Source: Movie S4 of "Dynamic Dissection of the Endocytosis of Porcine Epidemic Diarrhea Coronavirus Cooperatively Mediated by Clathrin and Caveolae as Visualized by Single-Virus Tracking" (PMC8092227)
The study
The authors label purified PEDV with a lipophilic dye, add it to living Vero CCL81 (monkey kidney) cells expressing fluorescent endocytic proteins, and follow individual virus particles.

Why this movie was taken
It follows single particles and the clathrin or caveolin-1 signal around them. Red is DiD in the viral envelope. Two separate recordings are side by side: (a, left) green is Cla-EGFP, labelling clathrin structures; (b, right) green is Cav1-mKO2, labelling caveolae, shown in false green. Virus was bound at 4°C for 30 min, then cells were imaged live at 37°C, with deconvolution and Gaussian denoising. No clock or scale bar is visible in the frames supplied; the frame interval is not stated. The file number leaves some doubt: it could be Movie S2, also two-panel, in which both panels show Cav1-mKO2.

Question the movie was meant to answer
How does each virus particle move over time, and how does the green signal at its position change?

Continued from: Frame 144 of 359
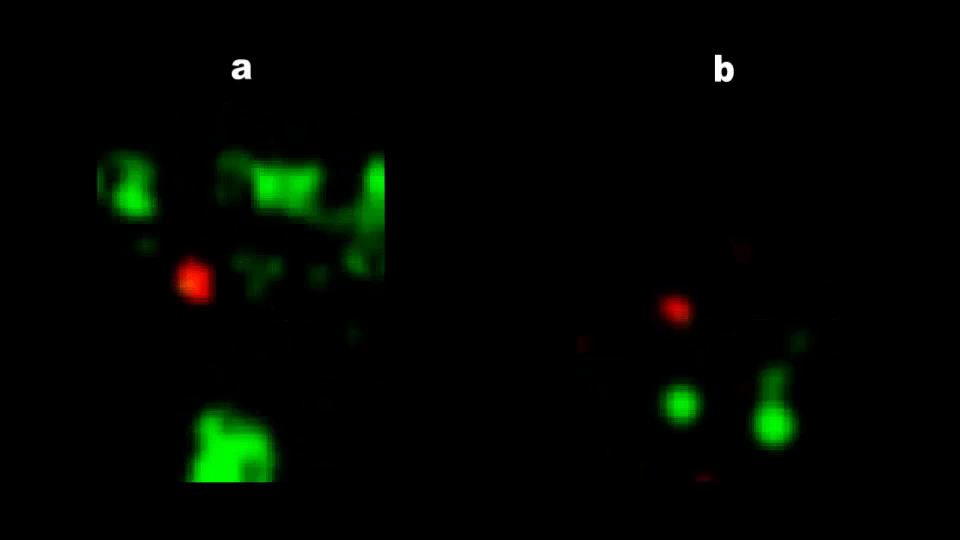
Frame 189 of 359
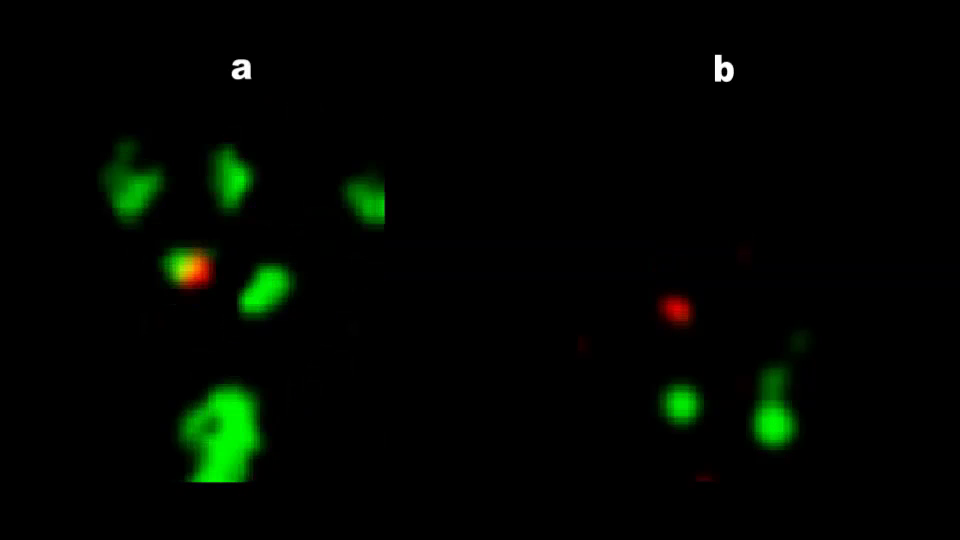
The clathrin cell's virion moves from flickering contact to a steadier clathrin association. In the first half the signal appears strongly on the neighbour's side, fades, returns more weakly over the particle, and sinks almost to nothing. It then comes back and overlaps the virion in every recorded image to the end of the interval, unlike the earlier passing contacts. It covers most of the particle as a compact spot, dims once, and finally shifts to the side facing away from the neighbour. A clear gap to the neighbour argues against blur. The compact peak fits a coated pit forming around the virion, as in clathrin-mediated uptake. The final offset, with clathrin extending beyond the DiD, could instead mean a small clathrin-bearing endosome or a pit beside the virion. The particle shifts only slightly, so neither scission nor inward transport is shown.

The neighbouring structure re-forms from its fragments, fades, then brightens into a compact body, so its earlier dimming was not permanent break-up; repeated assembly or movement in depth fits better.

The caveolin-1 cell remains held on the same frame.

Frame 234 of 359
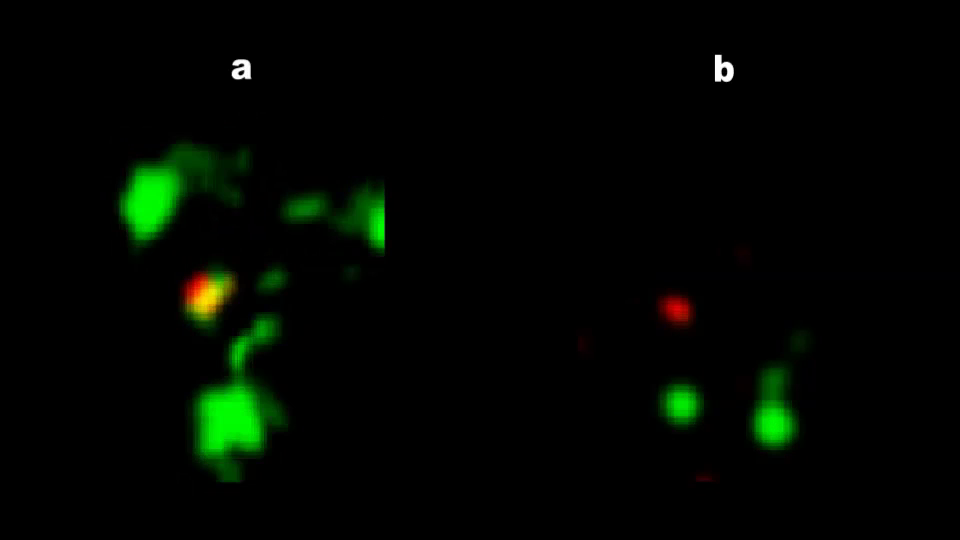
The clathrin cell's virion now gains and loses clathrin again and again. Soon after its signal almost vanishes, clathrin covers nearly the whole particle; this happens three times, and each time most of it is gone by the next recorded image. Between these peaks faint patches lie on one side and then the other. Some troughs come while other clathrin structures stay bright and sharp, so local change is needed there. One complete loss coincides with dimming and blurring of nearly all clathrin in the field, so focus explains part of the flicker. A coat maturing steadily around a virion should not come and go like this. Repeated short-lived coats are possible, but a clathrin-bearing membrane moving around, or above and below, a tethered virion would do the same; scission is not shown. By the end clathrin again overlaps most of the DiD, with a DiD-only rim, as the virion drifts slightly toward the neighbour and the large cluster. That brightening coincides with a wider one.

The neighbour sends faint bridges and a broad lobe to the virion, then shrinks to a weak spot. The large cluster extends a thin, probably tubular arm toward the pair, as endosomes can.

The caveolin-1 cell stays on its held frame.

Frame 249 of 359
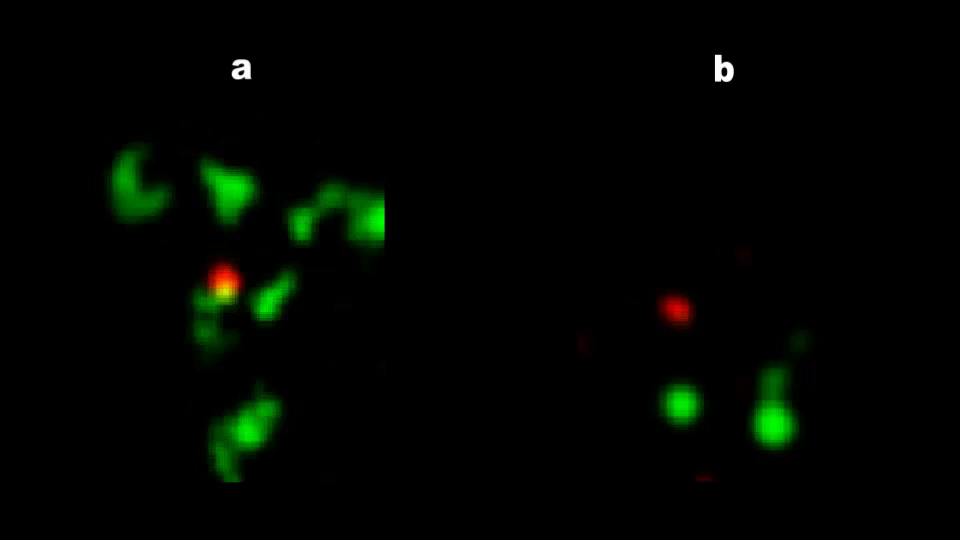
The clathrin cell's virion keeps a clathrin partner at every point sampled, now always on the side facing the large cluster. The signal first covers much of the particle with a short tail, becomes a cap beside it, dims, brightens again and briefly overlaps most of the DiD. It ends as a small overlap with a faint, irregular trail extending away, while the virion shifts slightly in the opposite direction. This consistent one-sidedness fits a virion at the edge of a clathrin-bearing endosome or pit cluster better than a coat closing around it. The final trail could be that membrane elongating or starting to separate, so scission is still not shown.

The neighbour brightens when the virion's clathrin is weak and nearly vanishes when it is strong, so a shared focal change cannot explain both; local assembly or independent movement is likelier. The large cluster loses its arm, perhaps by retraction or detachment.

The caveolin-1 cell remains on its held frame.

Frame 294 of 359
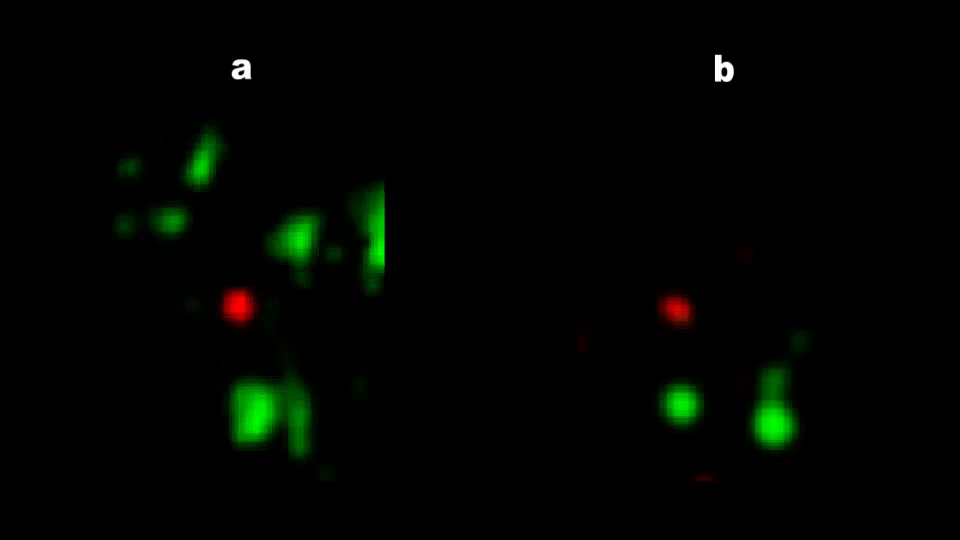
The clathrin cell's virion goes through its largest clathrin association yet, then loses it. Clathrin first overlaps most of the DiD, while the partner touches a second clathrin structure beside it. The partner then grows into a body larger than the virion, with the DiD particle at its rim, extends an arm, and breaks into thin pieces flanking the virion. As the body grows and breaks up, the virion's DiD falls to about half and recovers, falls again, then returns to strength. Bleaching cannot do that; the virion probably moves in depth or is tilted with the membrane that holds it. DiD is briefly bare, clathrin flickers back over the edge away from the large cluster, and the virion ends with DiD alone. Other clathrin structures are bright at that point, so focus alone is unlikely.

Gain followed by loss is what clathrin-mediated uptake and uncoating should produce. However, the size, branching, break-up and brief return fit a pit cluster, plaque or clathrin-bearing endosome dispersing at least as well as one coat being shed. The virion shifts only slightly, so it could be newly internalised or still tethered outside.

The caveolin-1 cell remains on its held frame.

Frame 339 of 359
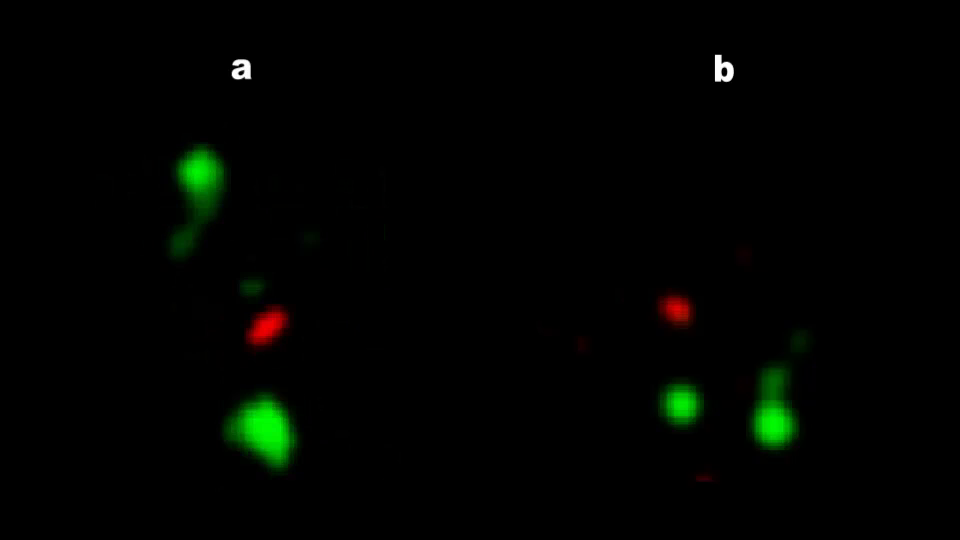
The clathrin cell's virion gains and loses a clathrin partner once more, which weakens any reading of the previous loss as final uncoating after uptake. A compact clathrin spot appears just beside the particle and is followed by a branched body that touches it. An elongated clathrin structure then overlaps one side, leaving the other side DiD alone. This again fits a virion meeting the edge of a tubular endosome or pit cluster better than a coat closing around it.

The overlap then vanishes along with almost every other clathrin structure except the large cluster, so a focal change probably contributes to the loss. When several structures return, the virion has only a faint, separate spot nearby, suggesting that the partner has dispersed or moved away. The virion finally elongates and shifts by about its own width, perhaps from looser tethering or slow transport, but internalisation is not shown.

The caveolin-1 cell remains on its held frame.

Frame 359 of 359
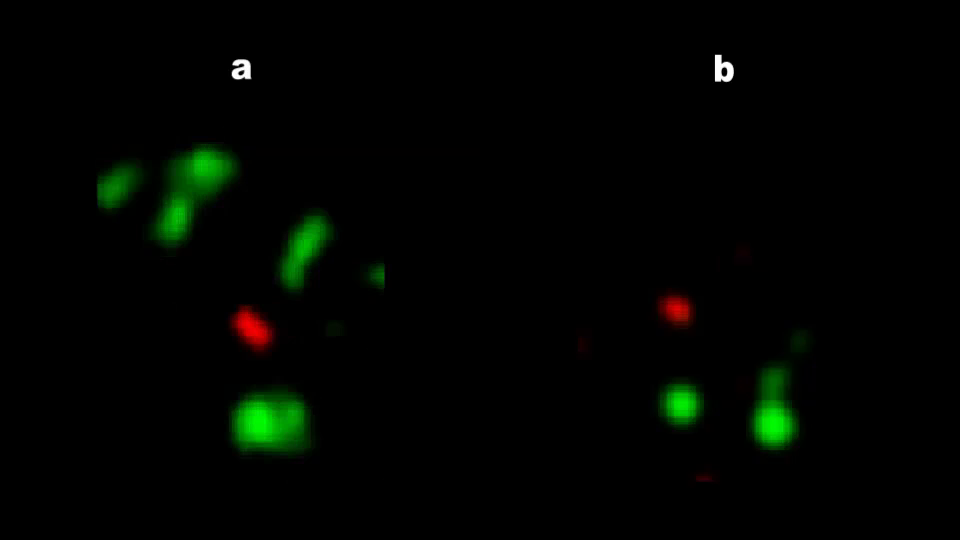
The clathrin cell's virion makes one more brief clathrin contact and ends the recording with DiD alone. The faint spot beside it probably moved onto the particle or brightened there, because clathrin overlaps that same side before disappearing. The neighbouring structure and large cluster dim at that moment, so focus may contribute. However, the virion stays bare when they brighten again, and even when the neighbour comes close to its edge, so the partner has probably dispersed or moved off.

The virion shifts back and forth within about its own width while its DiD alternates between rounded and elongated in different directions. This fits a tethered, jostling particle or closely packed virions, and makes the slow transport I suggested earlier unlikely.

Overall, this virion met clathrin repeatedly, in contacts ranging from a single recorded image to an unbroken run of 22, while the caveolin-1 cell's virion had one unbroken association of 16 images before losing it. Neither sequence proves uptake. The caveolin-1 cell remains on its held frame.

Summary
PEDV must cross a host membrane to deliver its genome. Clathrin normally assembles transiently around a forming pit, whereas caveolin-1 stays in more stable membrane domains. Virions bound in the cold can enter once warmed; here DiD marks their envelopes. The real time step is unknown. Each recorded image is held for two or three frames, giving 144 images of the clathrin cell and 49 of the caveolin-1 cell.

In the caveolin-1 cell, the tracked virion starts without caveolin-1, acquires it at frame 16, and keeps a partner whose position shifts around it for 16 consecutive images. It has lost that partner at frame 56 and shows DiD alone from then on. Two other virus-bearing caveolin-1 structures meet at about frame 81. This recording stops at frame 121 and is held afterwards.

In the clathrin cell, the virion stays essentially uncoated until about frame 106, despite touching neighbouring structures. Clathrin then flickers on it, stays for ten images (frames 166–189), and comes and goes rapidly (191–229), with near-complete overlap at 194, 201 and 214. A longer, 22-image association (231–284) grows into a body larger than the virion before breaking up. Further contacts follow, and the virion ends bare at frame 359. Neither virion shows demonstrable scission or inward transport.

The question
The movie answers this partly. Both virions make small, mostly local movements. The caveolin-1 cell's virion shifts about one particle width by frame 56, then stays nearly in place. The clathrin cell's virion jostles and ends about two widths from its start (frames 1 and 359), without a sustained directed run.

At the virion, caveolin-1 is absent, gained, then lost (frames 1, 16 and 56). Clathrin is gained and lost repeatedly (frames 106, 109, 174, 191, 201, 209, 269, 286, 316, 324, 341 and 344). These associations are compatible with endocytic engagement but do not prove uptake, because depth, scission and time step are unknown.

Companion recordings that the authors call productive differ most in what follows. In one, a virion keeps a compact clathrin spot, loses it, then moves several widths away (Movie S1a). In another, a virion travels off with its caveolin-1 (Movie S2a). Coat signal fluctuates there too, so fluctuation alone does not mean failure. Here each virion loses its partner and stays, which would suit unsuccessful endocytosis, although that is my inference.

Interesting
The clathrin cell's virion gains and loses clathrin many times (frames 106–344). It may trigger short-lived coats, which in other cells are common and dimmer than mature pits (PMC7192580), or meet passing clathrin-bearing membranes. I am sure of the repetition, but not the cause; focus changes account for some of it (frames 209 and 324). TIRF imaging with labelled AP2 and dynamin would separate surface pits from endosomes.

The caveolin-1 partner changes sides around its virion before disappearing (frames 24–56). A small caveolin-rich membrane may pivot around a tethered virion. My confidence is moderate, since motion between channels could contribute. Simultaneous two-channel imaging, with a surface-quenchable virus dye, would test both the movement and whether the virion was still outside.

Two virus-bearing caveolin-1 structures meet and become one body (frames 81–89). Caveolin-rich carriers might deliver several virions to one compartment. I am fairly sure they meet, but unsure that they fuse. Super-resolution imaging could resolve clustering, photoactivated caveolin-1 could test mixing, and nocodazole would test whether microtubules carry the approaching structure.

